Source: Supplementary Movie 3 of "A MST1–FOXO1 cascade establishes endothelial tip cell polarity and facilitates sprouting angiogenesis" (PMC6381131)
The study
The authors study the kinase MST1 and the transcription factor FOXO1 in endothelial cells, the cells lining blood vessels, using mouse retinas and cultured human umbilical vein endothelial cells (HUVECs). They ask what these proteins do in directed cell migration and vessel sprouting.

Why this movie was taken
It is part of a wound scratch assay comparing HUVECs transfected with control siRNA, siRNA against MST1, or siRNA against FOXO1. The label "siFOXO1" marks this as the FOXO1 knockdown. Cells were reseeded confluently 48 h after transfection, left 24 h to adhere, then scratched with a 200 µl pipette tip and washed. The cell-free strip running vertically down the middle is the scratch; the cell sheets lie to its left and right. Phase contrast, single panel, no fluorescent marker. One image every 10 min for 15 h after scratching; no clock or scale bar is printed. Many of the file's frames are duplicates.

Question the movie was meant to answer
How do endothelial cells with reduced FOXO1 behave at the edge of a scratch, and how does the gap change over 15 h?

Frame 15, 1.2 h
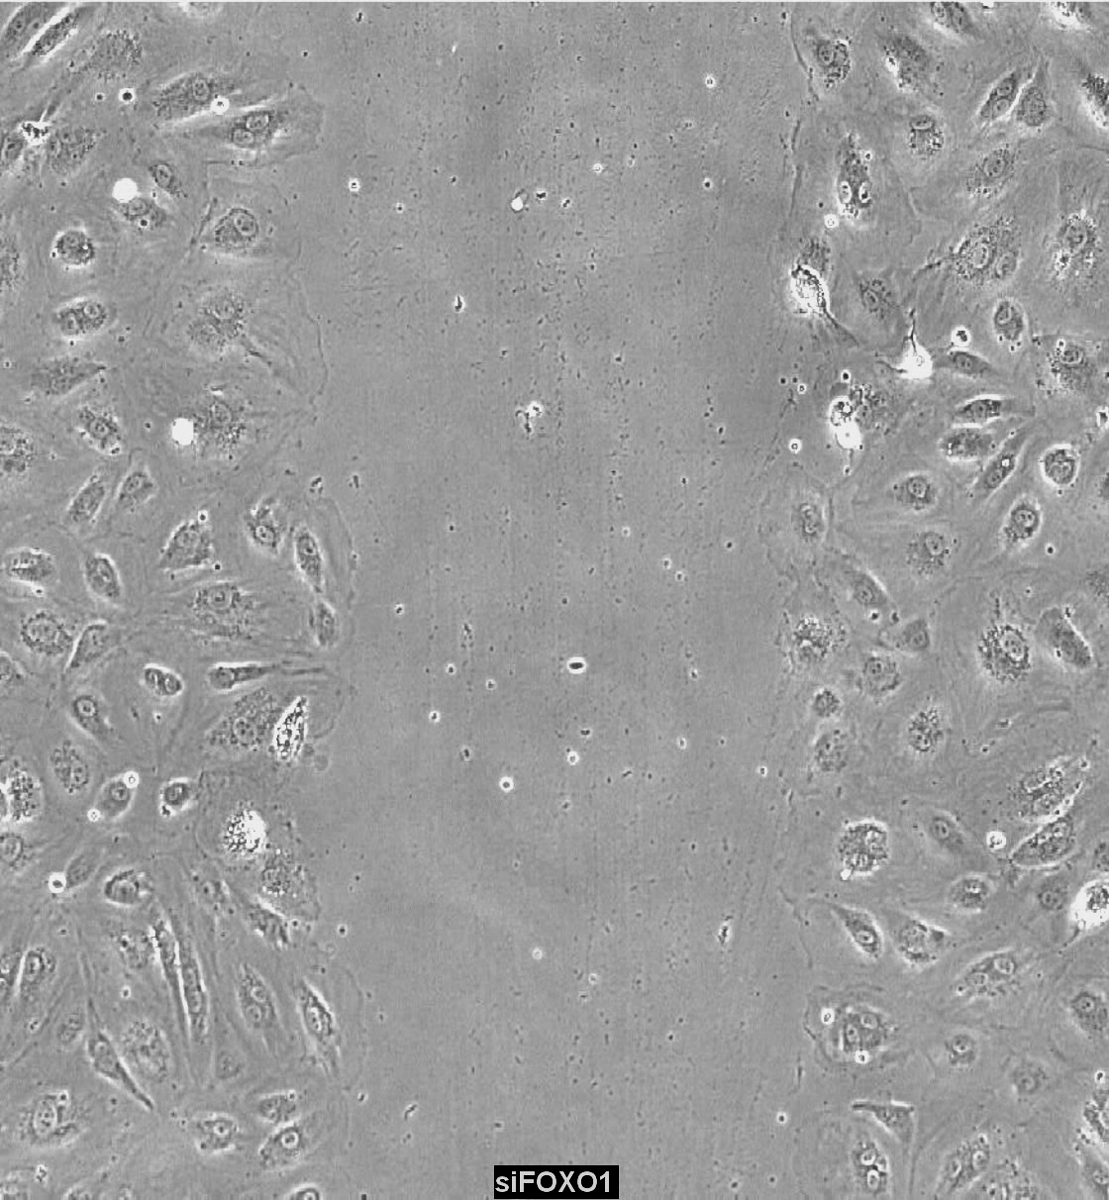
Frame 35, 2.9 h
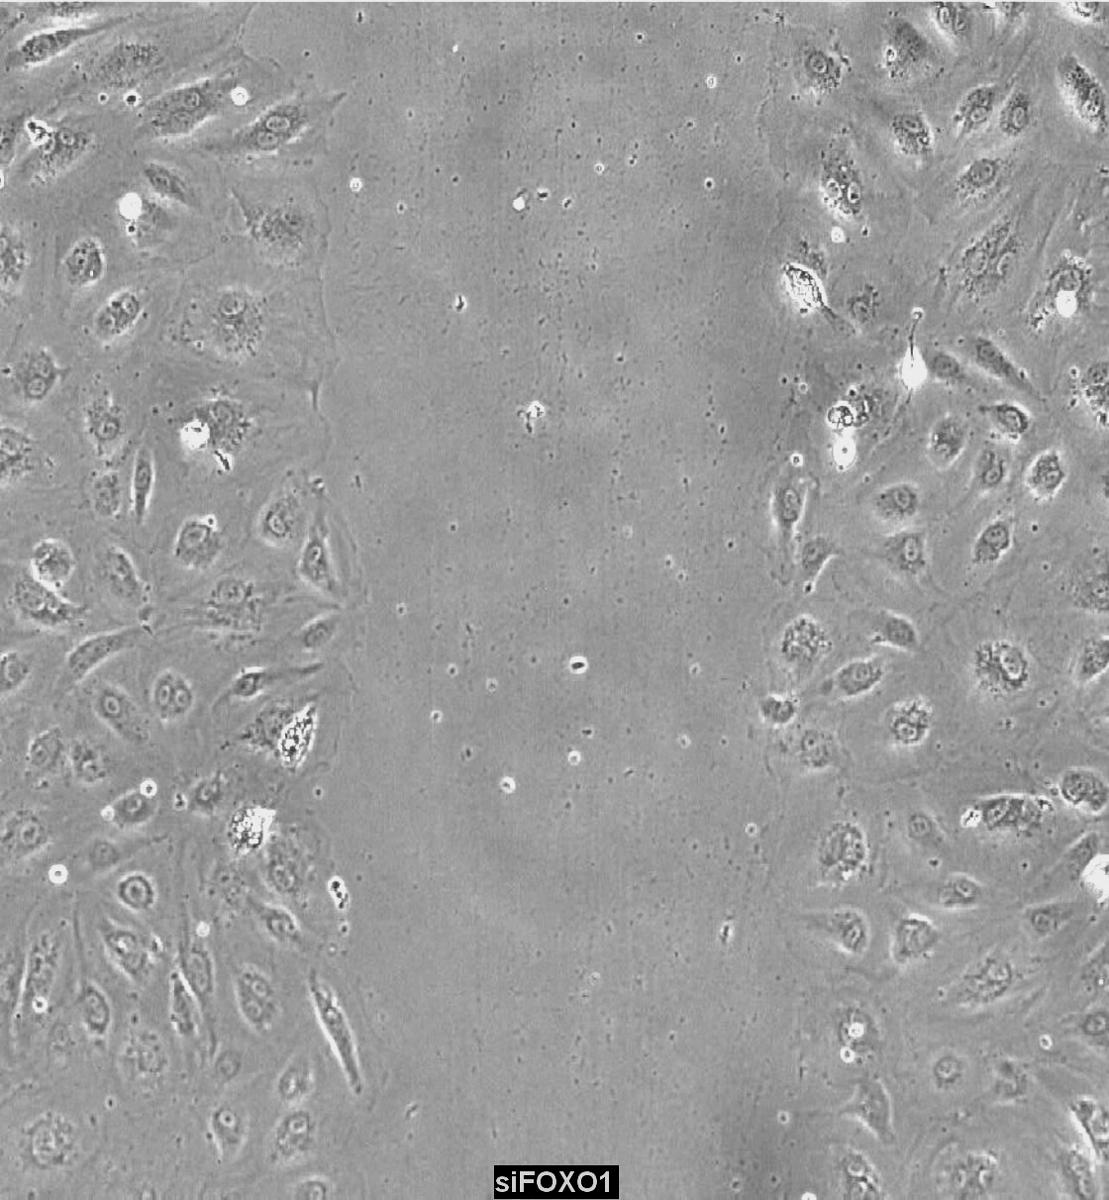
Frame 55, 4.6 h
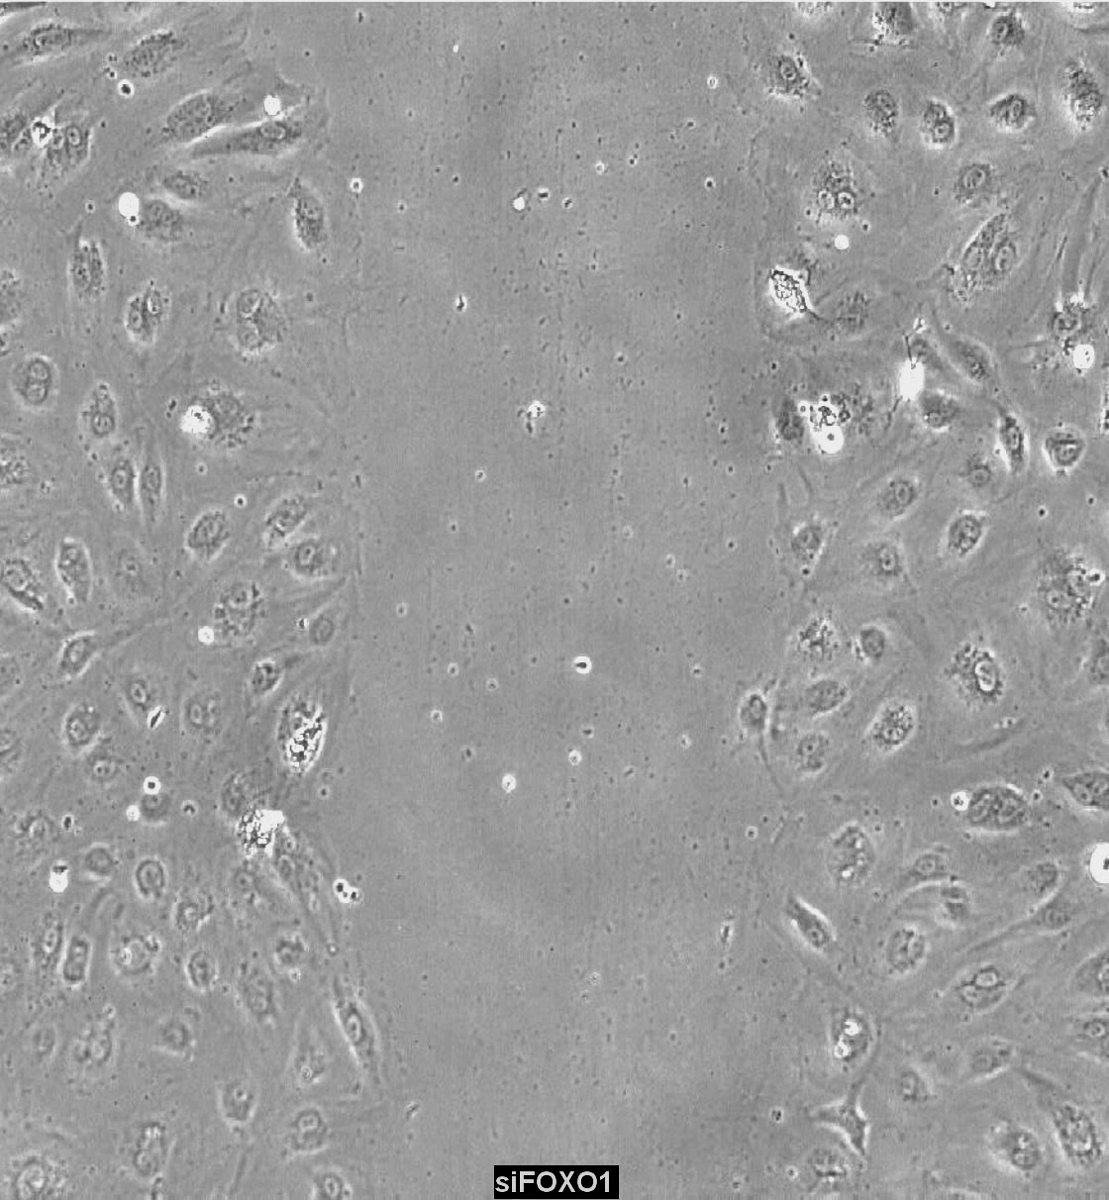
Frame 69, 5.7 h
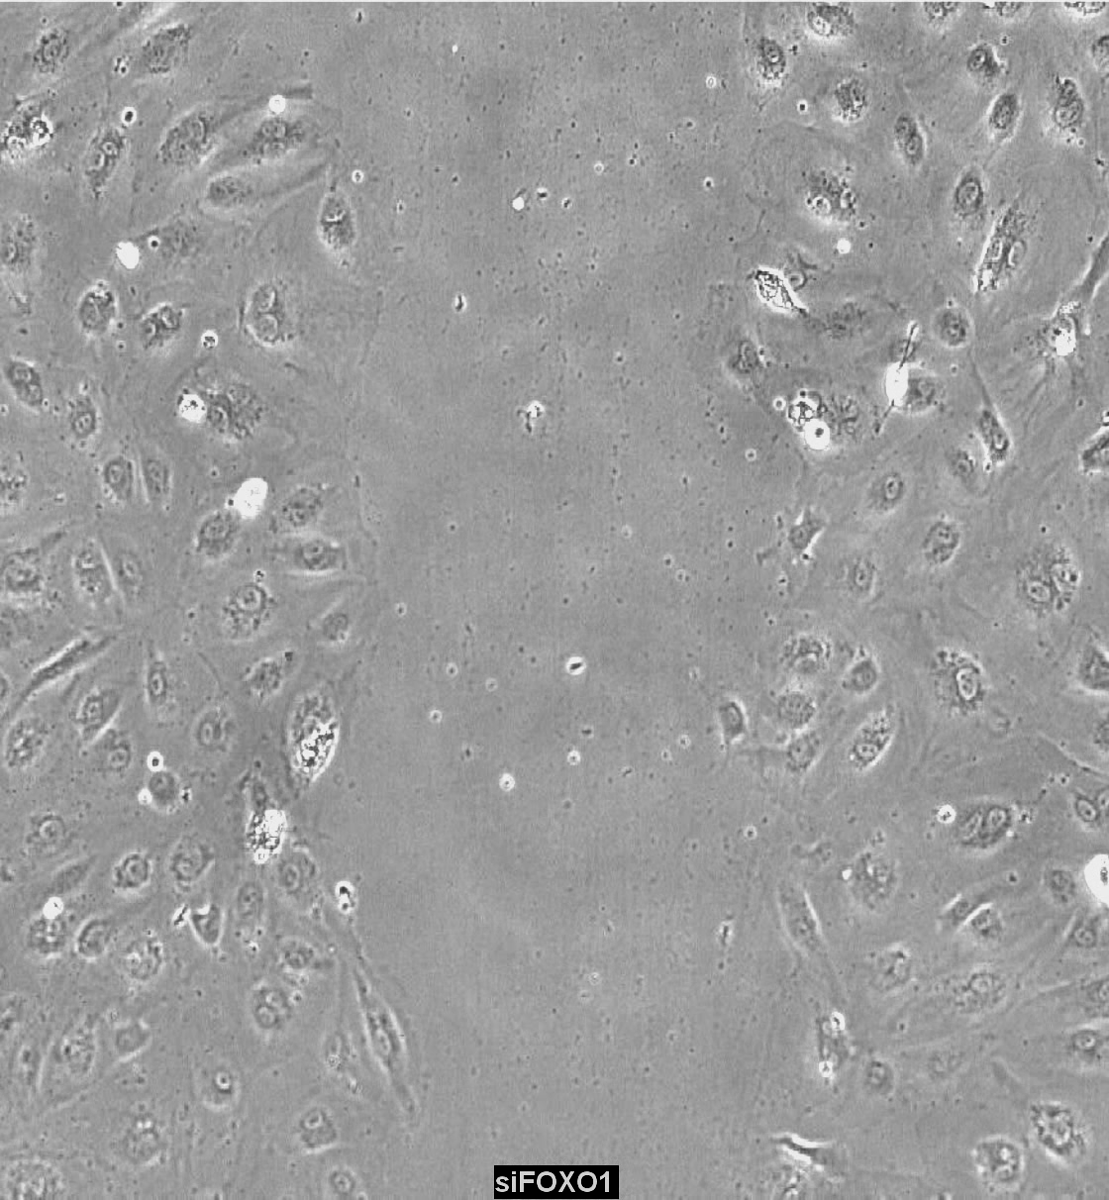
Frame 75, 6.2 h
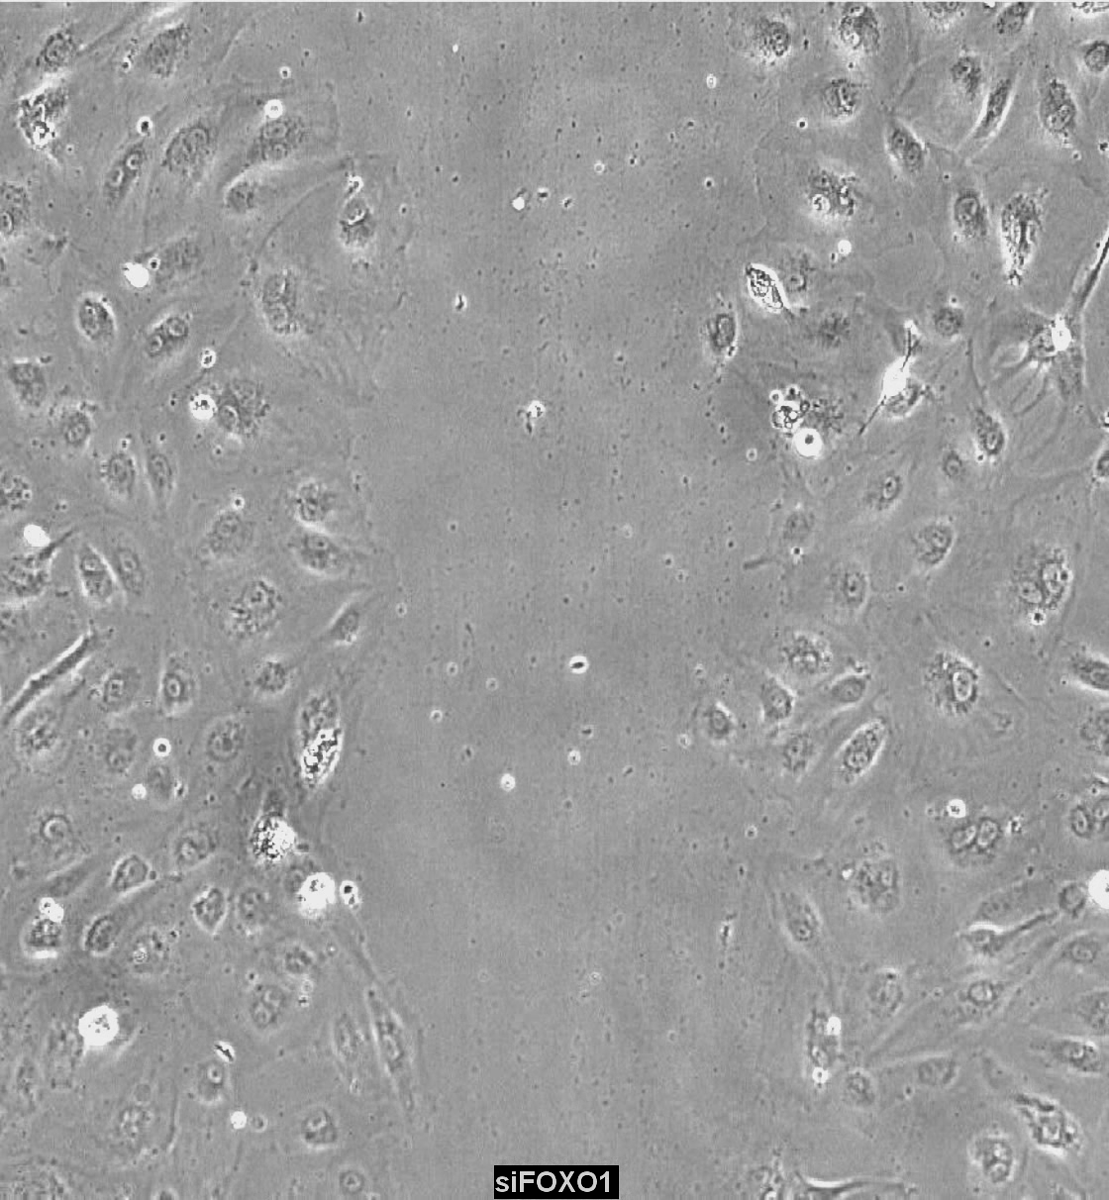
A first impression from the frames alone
A rounded cell stays pinned by spikes for about 12 h, then loses them as the neighbouring round body becomes a dark, mobile-looking cell. Seen: one body grows a spike by 0.4 h, which carries a small bead at its tip by about 2-3 h. It has spikes at both ends by about 5 h. The spikes swing and kink as surrounding cells move, and from about 8 h the lower one reaches or crosses the neighbouring ring-like body. At about 12.3 h that body is replaced by a dark elongated cell lying on the spike line. By 12.8 h the spikes are gone and the two bodies touch; by 14.5 h they are separating again. Established: rounded adherent cells can stay anchored by retraction fibres. Inference: the spikes are anchored tethers pulled by the monolayer, and contact, tension or tether release may have triggered re-elongation. Cell identity is uncertain: the dark cell could instead come from the spiked body, or from a cell hidden beneath. Earlier notes treated the opening and the spike loss as unrelated events.

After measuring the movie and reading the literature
A long-rounded cell reopens beside a neighbour's tether
In one pair of cells in a healing cell layer, a ball-shaped cell that had stayed round for many hours opened into a dark, shape-changing cell within ten minutes, about 40 to 50 minutes after a thin tether from a neighbouring ball cell straightened against it, but nothing shows that the tether caused it, and one similar opening without a tether was seen in the control movie.

Stated first, what could not be tested: no viability dye, force or adhesion measurement exists, the event happens once, and images come every 10 min (duplicates removed). Cause therefore stays open. Everything below concerns one pair of cells.

The reader's description holds, with two corrections. At the upper right border a bare bright ball grows thin processes within about 20 min and keeps them, kinking and swinging, for some 12 h. "Pinned" is too strong: the body travels 92 px, and the two neighbours followed throughout moved 65 and 113 px the same way, so it is tethered to a moving sheet. Second, the contact is older than it looks. A faint end of the lower spike lies beside or on the ring-like body from about 8 h, and a strand is still there just before the apparent touch.

Which body becomes which is settled for this pair. The ring is closed at 12.07 h and open at 12.24 h; its dark core lies within about 2 px of the old centre, and both bodies are separately visible in every step. The dark cell stretches from 14 to 65 px and shifts 75 px, against 8-49 px for nearby patches, suggesting a live cell.

Order limits cause. The old link straightens onto the ring's rim by 11.57 h. The ring opens 40-50 min later. Only then, between 12.24 and 12.41 h, does the upper spike let go, while the lower tip stays and the spiked body is drawn in. So spike loss did not precede the opening at this resolution, and contact alone had no effect for hours. A pull remains possible, at about one in four, as the timing is close and this was the only opener among 11 ended tracks.

Against a needed tether, 1 of 50 ended tracks in siCont, all inspected, opens in one step with no visible spike; siMST1 gives 0 of 11. The siCont case is not a perfect match: it was tracked for about 2 h, touches another body and stays put. Movie 6 appears to be the other side of the same field and adds nothing.

The source paper does not mention such cells in the text passages, Fig. 7, Supplementary Fig. 8 or supplements examined. Rounding on retraction fibres and respreading are known (PMC10165398). What remains new is one sequence in one pair. Deciding needs many pairs, a viability dye, membrane labels, faster imaging and tether cutting.

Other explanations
1) The tether triggered the opening (about 0.3). As first contact: about 0.05, because the link was present some 3-4 h earlier without opening. As a pull on straightening: about 0.25; for it, opening follows 40-50 min later at the same site, in the only opener of 11 ended tracks; against it, n=1, no force measurement, one untethered opening in siCont. 2) Tether release triggered the opening (about 0.03): upper tip still in place at f147 when the ring is open; a change inside the 10-min gap cannot be excluded. 3) Dark cell came from the spiked body or a hidden cell (about 0.05): both bodies are separate at f145-155 and the core appears inside the ring outline. 4) Spiked body dying, spikes being beaded apoptotic protrusions (about 0.3, compatible with the main account): for, tip bead, bleb-like stub at f151-157, final smooth ball; against, spikes last about 12 h. 5) Opening is collapse or death of the ring cell (about 0.1): against, it changes shape and shifts further than neighbours for 2.7 h. 6) Focus or splice artefact (<0.02): neighbours unchanged, no drift.

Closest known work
Nearest opened: PMC10165398 (passages), Dynamics of cell rounding during detachment: interphase HeLa cells losing adhesion round up on retraction fibres and can respread on a substrate. Same: rounding, fibres, respreading. Differs: enzymatic detachment, no tether from one rounded cell to another, minutes rather than hours. PMC4490561 (opened, passages), beaded apoptopodia: beaded thin protrusions from apoptotic monocytes. Same: beaded thin processes. Differs: monocytes, shed fragments, no long anchoring or neighbour effect in the passages read. Not opened: PMC7614879 (retraction fibres and mitotic respreading), PMC6170572 (recovery of dying cells). Searches on re-attachment to a monolayer and on contact-triggered respreading gave no match. Left as new: only the particular sequence, tether straightens, linked cell opens, bodies drawn together, in one pair.

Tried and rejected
My own earlier statement that the spike was clear of the ring before f139 was wrong: a faint strand is visible. Automated search for dark bright-rimmed cells found only this cell in the main movie and none elsewhere, though dark refractile bodies are visible by eye in siCont, so that negative is not counted. First siCont threshold gave no tracks; retuned, 69 long tracks, 50 ended, all 50 now inspected. siCont candidates rejected: (450,450), f147-155, bodies drift and cannot be matched; (101,173), bent and refractile throughout. siMST1 candidates rejected: (882,221), breaks up among debris, and (289,751), bent throughout. Another process-bearing bright body in the main movie retracts its process at f81-87 but touches no ring body. Worm-like objects at the left edge are passing debris.

